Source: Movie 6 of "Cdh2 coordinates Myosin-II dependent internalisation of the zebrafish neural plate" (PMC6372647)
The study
The authors use live confocal imaging and mutant analysis to ask how cells of the zebrafish neural plate, at the level of the future hindbrain, move and change shape as the plate becomes neural keel, rod and tube. They test the roles of the cell adhesion protein Cdh2 (N-cadherin) and of Myosin-II.

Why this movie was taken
It films a living cdh2/pac (parachute) mutant embryo, for comparison with a wild-type embryo filmed in the same view. It is a single-panel transverse view at hindbrain level; dorsal is presumably up, as in the wild-type movie. Grey signal marks cell membranes (CAAX-GFP according to the matching figure; the movie caption does not name the label). The cyan arrowhead marks the midline, 'ov' the otic vesicles (hindbrain landmark), and yellow dots outline the neural tissue where drawn. Frames are every 5 min, from 10 to about 15.25 h post fertilisation; the printed clock is hours:minutes from movie start (00:00 to 05:15). No scale is given.

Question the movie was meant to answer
How do the shape of the neural tissue and the arrangement of its cells change over this period in an embryo mutant for cdh2?

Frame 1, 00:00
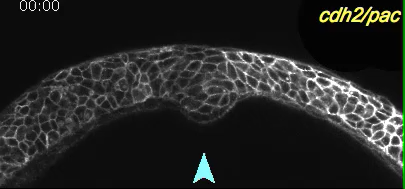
At 10 h post fertilisation the future hindbrain of this cdh2 mutant is still an open plate, lying in a broad arch over the yolk, which is dark because the membrane label outlines only cells. Deep cells sit several deep beneath a thin, flattened covering, probably the enveloping layer. The boundaries between neural plate, lateral ectoderm and underlying mesoderm are not marked here. At the midline a rounded cluster of cells bulges into the yolk, probably the axial mesoderm that will form notochord.

In wild-type zebrafish, neural plate cells converge on the midline, elongate and interdigitate, and the plate thickens into a solid keel and rod before a lumen opens. Cdh2 links neighbouring cells through catenins to actomyosin, so it could let cells grip one another and pass on tension as they move inward. The mutant tests which of these steps need that adhesion.

Cells next to the midline are already somewhat elongated and tilted, while those further out are mostly rounded or polygonal and closely packed. The tissue is therefore still cohesive without normal Cdh2, perhaps through other cadherins or maternal product. No midline furrow or keel is evident, and one frame cannot show whether convergence is already slow. The brighter membranes on one flank probably reflect uneven label or imaging depth.

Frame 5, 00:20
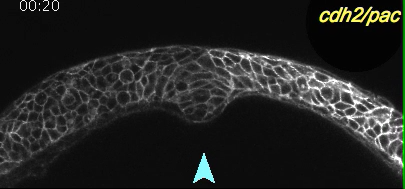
The neural plate is still an open arch with no furrow or keel, but its cells are moving without normal Cdh2. On the brightly labelled flank, cells that can be followed from frame to frame slide steadily toward the midline. Once the slow drift of the midline itself is allowed for, the dimmer flank moves inward at a similar pace, about a fifth of a cell diameter every five minutes. Early convergence therefore happens on both sides and is not abolished.

The clearest reorganisation is at the midline, where flattened, transversely elongated cells now arch over a cluster of rounder cells that bulges into the yolk. In the wild-type film at this clock, similar arching cells form the midline of the neural plate above a rounded axial cluster. The arches here are therefore probably neural and the deep cluster axial mesoderm, so the two tissues seem able to sort apart in the mutant.

Beside them, plate cells remain tilted and modestly elongated, while scattered round cells further out are probably rounding for mitosis, although no division is resolved.

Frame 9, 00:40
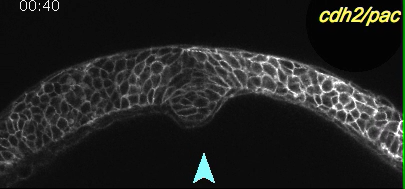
The neural plate keeps drawing its cells inward, but they are not yet building a keel. On the brightly labelled flank, a large round cell and its neighbours move medially together in steady steps, further than the midline structures drift. These cells largely keep their neighbours, so contacts still hold well enough for coordinated convergence, perhaps through other adhesion molecules. The round cell stays round for about 15 minutes without visibly dividing, so mitosis remains only a possibility.

At the midline, the axial mesoderm resolves into a compact, lens-shaped group of flattened cells beneath a sharper curved boundary. Above it, the elongated midline cells of the neural plate arch over and fan toward the dorsal midline, as they do in the wild-type film.

Elongation and orientation near the midline are thus not blocked in the mutant. The plate has not clearly thickened, however, and its dorsal surface shows no furrow, so the harder test of Cdh2, keel formation, still lies ahead.

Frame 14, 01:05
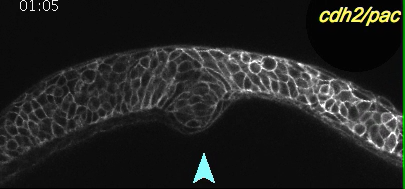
Medial neural plate cells are now elongating more strongly without normal Cdh2. On the dimmer flank beside the axial mesoderm, cells that were polygonal or modestly tilted become a bundle of long, slender profiles leaning toward the dorsal midline. On the other flank, deep cells form a palisade of taller cells, while many cells above them stay round. Deep cells therefore seem to polarise first. In wild type, such lengthening helps cells interdigitate into a single layer, but no such merging is resolved here.

Convergence continues farther out: a rounded deep cell moves medially, though nearby contacts are rearranging. In the superficial plate a single large round cell at 00:50 is followed by two touching round cells from 00:55. This could be a division, although one of the pair is about as large as the earlier cell.

The axial mesoderm rounds from a lens and bulges slightly deeper into the yolk, as compacting notochord precursors might. The adjacent plate has hardly thickened and has no furrow, so elongation is outpacing visible keel formation.

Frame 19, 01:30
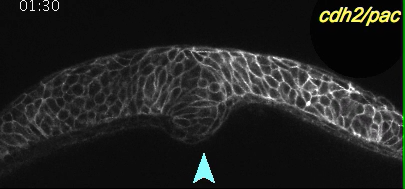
Medial elongation now spreads on the brightly labelled flank. Over 25 minutes, the cells beside the axial mesoderm become a bundle of long, oblique profiles reaching through much of the plate, and superficial cells join them. The round cells prominent there have gone by 01:20, perhaps by finishing mitosis, leaving the section or being absorbed into the elongating population. Polarisation is thus no longer confined to the deep cells, although the plate farther out is still several cells deep.

Convergence continues without normal Cdh2: lateral cells on this flank move steadily medially while exchanging some neighbours. One round cell shrinks in section and disappears from view, so it may have left the plane, divided or died.

The midline tissue bulges deeper into the yolk, and the neighbouring plate is perhaps slightly thicker. Fanned and rounded cells now crowd above the axial mesoderm, blurring its upper boundary, so how much of this growth is neural is uncertain. The dorsal surface stays smoothly arched, without a furrow or a distinct keel.

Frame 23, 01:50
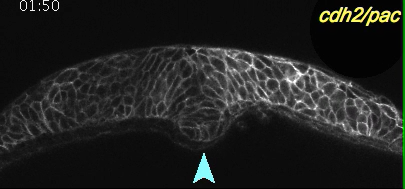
The medial neural plate is becoming organised around the midline, again without normal Cdh2. The crowded, partly rounded cells above the axial mesoderm give way to slender profiles, and by 01:50 elongated cells on both flanks lean toward a shared dorsal midline like a chevron. At their meeting point a tiny gap, darker than any cell interior, opens beneath the enveloping layer at 01:50. In wild type, extracellular space appears at this place as midline cells internalise, and cdh2 mutants have more gaps between surface cells (PMC12509490), so either could explain it. One frame is too little to call it a furrow.

The plate beside the midline is modestly thicker, about 30% above its starting value on both flanks, and its lower surface bulges slightly deeper into the yolk. Convergence probably supplies this tissue: laterally, a deep cell that is round at 01:35 moves medially in steady steps, becoming boxier as it is squeezed against its neighbours. Superficial cells on the bright flank remain rounded over elongated deep ones, so layering persists.

The axial mesoderm condenses into a smaller, sharply outlined group whose deepest cells are now upright and boxy, above a separate thin layer. Flattened profiles still arch over it and are probably neural.

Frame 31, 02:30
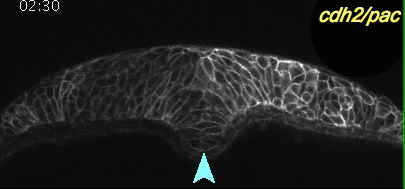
Medial elongation is spreading outward without normal Cdh2, but the shape change has yet to become a distinct keel. On the brightly labelled flank, oblique slender cells now form a wider palisade that ends quite abruptly against rounded, irregular lateral cells. This could be a timing gradient or a change of tissue type. The two flanks lean together at the dorsal midline and splay around the deep midline tissue.

The bulge pushes deeper into the yolk and becomes wedge-shaped, while the adjacent plate hardly thickens. The boxy axial group dwindles to a few profiles, one of them rounded at 02:00 to 02:05, and its outline fades. By 02:30 flattened transverse cells reach the tip of the wedge. Either the axial cells have flattened, or they have left this section and neural cells have taken their place. The earlier dimple closes by 02:00, which supports not calling it a furrow.

Farther out, convergence continues, with a deep cell cluster carried medially as its cells change neighbours. By 02:25 it looks like a rounded whorl, perhaps local disorganisation or cells arranged around a shared centre. A deep cell nearby rounds up, then shrinks in section, consistent with mitosis or with leaving the plane.

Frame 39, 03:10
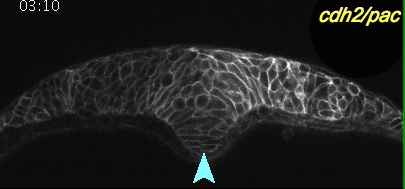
The mutant plate is still shaping and shifting its cells, but inward movement on both flanks drops to about half its earlier pace and raises no keel. On the brightly labelled flank, the palisade cells bend into long curved profiles, with their deep ends crowded where the plate meets the bulge. Next to them, the block of rounded cells narrows and drifts medially, and by 03:05 some of its cells run deep to superficial. The abrupt edge noted earlier therefore looks partly like a moving front of elongation. Round superficial cells come and go within this block, probably in mitosis, though no division can be followed. Small filled bodies appear along its lateral edge from about 02:55, possibly dying or shed cells.

At the midline, the deep wedge becomes a regular ladder of flattened transverse cells. In the wild-type film at this clock, transverse cells like these make up the deep part of the neural keel, so the ladder is more likely neural than stacked notochord precursors, though no tissue marker separates them. Above it, larger rounded cells under arched ones blur the earlier chevron; cells here may be disordered, or dividing, without Cdh2. The dorsal surface remains smooth and the adjacent plate no longer thickens. Farther out, the whorl persists, so it is a stable group rather than passing disorganisation.

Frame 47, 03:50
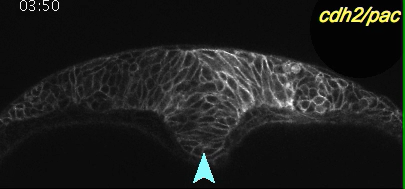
The last rounded block on the brightly labelled flank has joined the palisade without normal Cdh2. Its cells lengthen and narrow as its lateral edge moves steadily toward the midline. By 03:45 most are deep-tapering columns ending in a bright, crowded deep corner, with a few small cells still wedged along the edge. This supports a moving front of elongation. Beyond a sharp border, the whorl, now small rounded cells, travels inward in step with the block. It is probably lateral neural plate that has not yet elongated, although nothing here marks its identity.

At the midline, cells divide. One round cell becomes a touching pair at 03:15 that separates along the superficial-deep axis by 03:20, and a second round cell probably does the same by 03:40. In wild-type hindbrain, plate cells divide along this axis, whereas keel cells divide across the midline (PMC2791883), so the orientation looks plate-like, although two cells prove little. Slender profiles pointing inward from both flanks then take over. The regular ladder becomes irregular and interlocking and merges with the cells above without a clear boundary, so the wedge reads as a broad, shallow keel.

Bright granules line the block's lateral edge from about 03:15, and filled round bodies lie superficially beside it, possibly dying or shed cells. The dorsal surface remains without a furrow.

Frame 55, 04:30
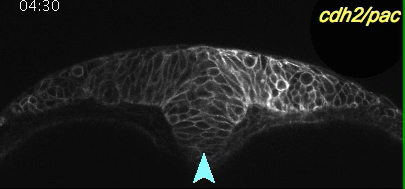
Both flanks of the neural tissue keep converging without normal Cdh2, but at about half the early pace, and no tall keel rises. The lateral limits of the elongated tissue move inward on both sides, while the dorsal surface and the wedge's depth hardly change and the plate beside the wedge thins on the dimmer flank. Where the converging tissue goes is therefore unclear; extension along the body axis, out of this section, is one possibility.

Within the wedge, cells reorient. Slender oblique profiles become nested arches by 04:05, anchored at the corners where plate meets bulge; by 04:30 transverse cells are stacked well toward the dorsal surface. This resembles the turn wild-type cells make as a plate infolds, supporting a broad, shallow keel. In the wild-type film, transverse cells already fill a much deeper keel at this clock.

The bright flank's lateral border loses its sharpness. Its palisade narrows, and the whorl opens into mixed rounded cells beside large round ones, possibly mitotic or loosely attached, so the border does not behave like a lasting tissue boundary. The superficial filled bodies shrink to bright granules and then disappear, consistent with dying or shed cells.

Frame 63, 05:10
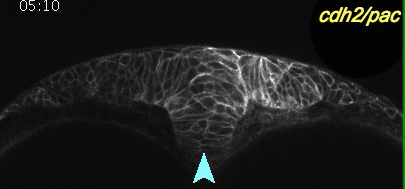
Cells on the brightly labelled flank reorganise quickly without normal Cdh2, even though convergence has slowed to about a quarter of its early pace. The large rounded cells are gone by 04:45, perhaps after mitosis, and their neighbours lengthen into a fan whose narrow ends gather at one superficial point, sharpest by 05:05. This suggests local apical constriction, though neither Myosin nor polarity is visible here. In the study's film of an embryo depleted of Cdh2 by morpholino, Myosin-II is high across a wide expanse of the dorsal surface, so constriction away from the midline is plausible.

Farther out, small rounded cells become oblique columns in a compact group with a smooth convex base. The loose arrangement I noted at 04:30 was therefore temporary. These cells descend from the whorl that travelled inward with the plate, so they are probably its lateral wing elongating late.

Medially, the leaning palisade cells are turning into the wedge: transverse arches now reach almost to the dorsal surface, and a bright, nearly continuous border separates them from the fan. The wedge's neck narrows slightly but its depth hardly changes. Infolding-like reorientation thus continues, but the dim flank still leans inward and the tissue remains a broad, shallow keel.

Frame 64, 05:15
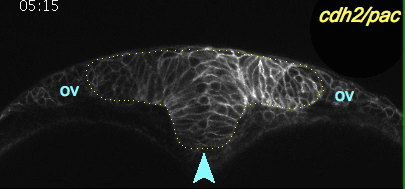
At the last time point, the cdh2 mutant's neural tissue is T-shaped: a medial keel with a broad wing still lying on each side. Little moves in these five minutes, but the authors' outline shows which cells are neural. It takes in nearly the whole wedge, including its stacked transverse cells, and the compact lateral group; the otic vesicles are marked farther out. The outlined tissue is about 2.4 times as wide as it is deep. In the wild-type film at this clock it is a compact keel about as deep as it is wide, filled by transverse cells.

Medial cells have therefore reoriented into transverse stacks and sunk inward without normal Cdh2, while lateral cells elongated, and some gathered their superficial ends, without completing the journey. This agrees with other work showing that Cdh2 is needed to complete convergence of the lateral plate (PMC2791883). In cdh2 mutants, surface cells keep contracting in pulses but shrink less, and their protrusions point less toward the midline (PMC12509490). Weak adhesion probably fails to turn actomyosin tension into movement. A few rounded cells in the wedge may be dividing. No midline seam or lumen is visible, but the wild-type film shows neither at this clock, so their absence is not yet a defect.

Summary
In wild type, neural plate cells converge on the midline, elongate and interdigitate to form a solid keel and then a rod. Cdh2 links neighbouring cells to one another's actomyosin, so it could transmit the pull. In this mutant, convergence starts anyway: by 00:20 to 00:40 cells on both flanks move medially, and on the brighter flank they largely keep their neighbours. Medial cells lengthen by 01:05, deep cells apparently first, and elongation spreads outward, reaching the last rounded block on the brighter flank by 03:50. The plate thickens by about 30% up to 01:50, then stops. A midline bulge becomes a deep wedge by 02:30, and cells within it form transverse stacks that reach almost to the dorsal surface by 05:10. Midline cells divide at 03:15 and probably 03:40. Convergence slows, to about a quarter of its early pace after 04:30. From 04:45 lateral cells on the brighter flank form a fan and a compact group of oblique columns.

At 05:15 the outlined neural tissue is T-shaped, with a medial keel and a broad wing on each side. The small midline cluster at 00:00 was probably axial mesoderm. It dwindles between 01:55 and 02:30 as flattened transverse cells, probably neural, come to fill the wedge. No lasting furrow, lumen or continuous midline seam appears; the wild-type film shows no seam or lumen by this time either.

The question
The movie answers the question clearly for tissue shape and partly for cell arrangement. Without normal Cdh2, the open arch (00:00) narrows and sinks medially (02:30, 03:50) but ends T-shaped, its wings still lateral (05:15). The plate narrows by only about a third from 01:50 to 05:10, and ends about 2.4 times as wide as deep, whereas the wild-type film shows a keel about as deep as wide. Medial cells change from tilted or polygonal to slender and oblique (01:05, 02:30), then to transverse stacks (05:15). Lateral cells stay rounded longer, elongate late, and do not complete the inward journey.

Convergence is slow well before the T appears. Scaled to starting plate thickness, cells move inward roughly half as fast as in the wild-type film between 00:40 and 02:30, although this compares one embryo of each. Other work also finds convergence inhibited in cdh2 mutants although surface cells still contract in pulses (PMC12509490). Whether this is delay or arrest cannot be told, because filming stops here. Individual intercalations were not resolved.

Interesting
1. Superficial ends of lateral cells gather at one point on the brighter flank (sharpest at 05:05). This could be local apical constriction that contracts without drawing the wing inward, because weak adhesion fails to pass on tension. In the study's film of a Cdh2-depleted embryo, Myosin-II is high across a wide dorsal expanse, which fits. It could instead be an ectopic apical focus, since N-cadherin mutants form ectopic planes of apical junction proteins in the lateral plate (PMC2791883). Confidence is moderate for the shape and low for the cause. Imaging Myosin-II with an apical marker in the same cells, plus laser cuts beside the fan, would separate these.

2. Elongation advances from medial to lateral, apparently in deep cells first (01:05 to 03:50). Cells could respond to a spreading signal, to contact with underlying mesoderm or matrix, or to crowding. Confidence is moderate, because cells moving through the section can mimic a front. Mosaic labelling with 3D tracking, and disrupting the matrix, would separate these.

3. Filled round bodies and bright granules appear along the brighter flank's lateral border from about 02:55, lie superficially by 03:50, and vanish by about 04:30. Poorly anchored cells could be dying or being shed. Confidence is low, from a single site. A live caspase reporter or annexin V, counted in mutants and siblings, would test it.

